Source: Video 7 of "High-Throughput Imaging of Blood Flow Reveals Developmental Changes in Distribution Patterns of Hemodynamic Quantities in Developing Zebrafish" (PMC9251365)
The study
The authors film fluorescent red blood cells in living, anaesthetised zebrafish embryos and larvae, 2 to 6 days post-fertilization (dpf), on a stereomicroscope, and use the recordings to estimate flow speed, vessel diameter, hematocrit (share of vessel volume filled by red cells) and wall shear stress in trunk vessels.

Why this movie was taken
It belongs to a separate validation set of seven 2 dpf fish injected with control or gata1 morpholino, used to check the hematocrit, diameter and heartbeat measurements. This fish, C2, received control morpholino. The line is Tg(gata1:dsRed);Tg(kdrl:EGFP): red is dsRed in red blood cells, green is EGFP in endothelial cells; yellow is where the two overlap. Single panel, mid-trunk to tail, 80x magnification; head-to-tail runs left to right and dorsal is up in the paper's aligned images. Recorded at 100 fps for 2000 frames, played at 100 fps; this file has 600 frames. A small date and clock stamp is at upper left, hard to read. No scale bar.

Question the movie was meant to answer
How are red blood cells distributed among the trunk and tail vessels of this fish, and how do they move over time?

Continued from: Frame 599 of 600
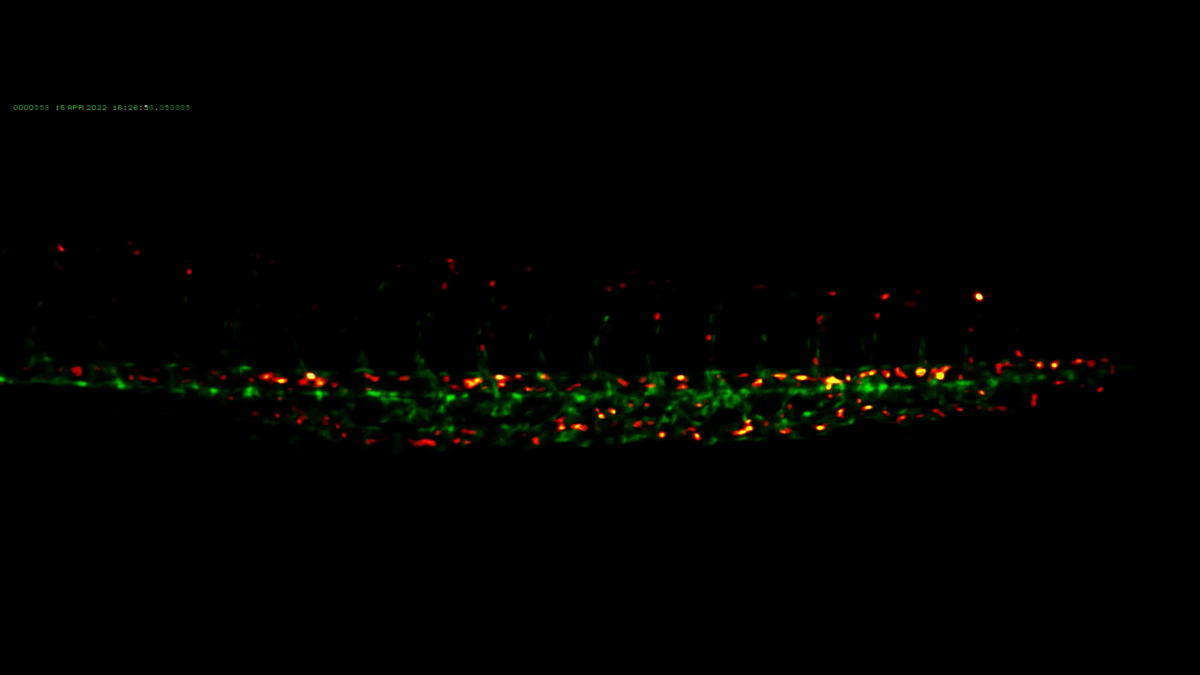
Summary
The heart drives red cells tailward along the dorsal aorta. They turn at the tail tip and return headward, mostly along the ventral vein, while some detour through intersegmental vessels and the dorsal anastomotic vessel. Routes never change: of 18 intersegmental paths followed, nine carry cells up and nine down, near the 50:50 balance known in this trunk [PMC6737902]. All 600 frames differ, and the stamp's digits turn over every 30 frames, so the file spans about 20 s. It holds about 60 beats, one every ten frames (about 180 per minute). Wild-type fish at this age averaged 162 in another study [PMC10721208]. Aortic cells creep, then surge about tenfold in the trunk and five- to tenfold toward the tail, without measurable reversal. The network damps and delays this pulse: about five- to sixfold in mid-trunk arteries, threefold in venous intersegmental vessels, and three- to twofold along the vein. Venous branches lag arterial ones by under a frame (about 25 ms), and the headward vein lags the aorta by about 50 ms. The small tail arteries nearly stop in diastole. The ventral vein thins by about 40% near frame 105 and recovers by 205.

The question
The movie answers the question clearly for distribution, routes and rhythm, and partly for speed. Red cells are concentrated in the aorta and ventral vein, fewer occupy the plexus meshwork, and they are sparse in intersegmental and anastomotic vessels throughout. Their abundance resembles that of the other control fish and far exceeds that of a strongly affected gata1 morphant. Frames 3 to 7 show tailward aortic flow, the tail turn, headward return, and climbing and draining side branches. The pulse is present from the first beat to the last. Heart rate can be counted here. Absolute speed and hematocrit cannot: cells overlap, the fastest aortic cells are hard to match between frames, and there is no scale bar.

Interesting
The last artery near the tail tip carries dense trains of red cells from about frame 90 to 205, then almost none from about 237 to 437 (nearly 7 s, 20 beats), although the aorta beneath stays populated. Plasma skimming, chance arrivals or a temporary narrowing at the mouth could cause this. The gap is well supported, its cause is not. Tracking red cells with a plasma tracer, while imaging the branch wall, would separate these.

One plexus site catches cells repeatedly (about frames 96–135 and 316–535). They rock with the beat, its signal drops and refills, and they finally leave. Confidence is high for lodging and release, moderate for turnover among different cells. A channel about as narrow as the cells is the likeliest cause; confocal imaging with a lumen tracer would test it.

Near frame 500 a bright aortic cell drops ventrally and then drifts headward in the plexus, without reaching the tail-tip turn. It may mark a direct aorta-to-plexus connection that shunts flow from the tail tip. Confidence is low, because vessels overlap in projection. Three-dimensional imaging of the lumen, then laser occlusion of the channel while following tail-tip flow, would test this.

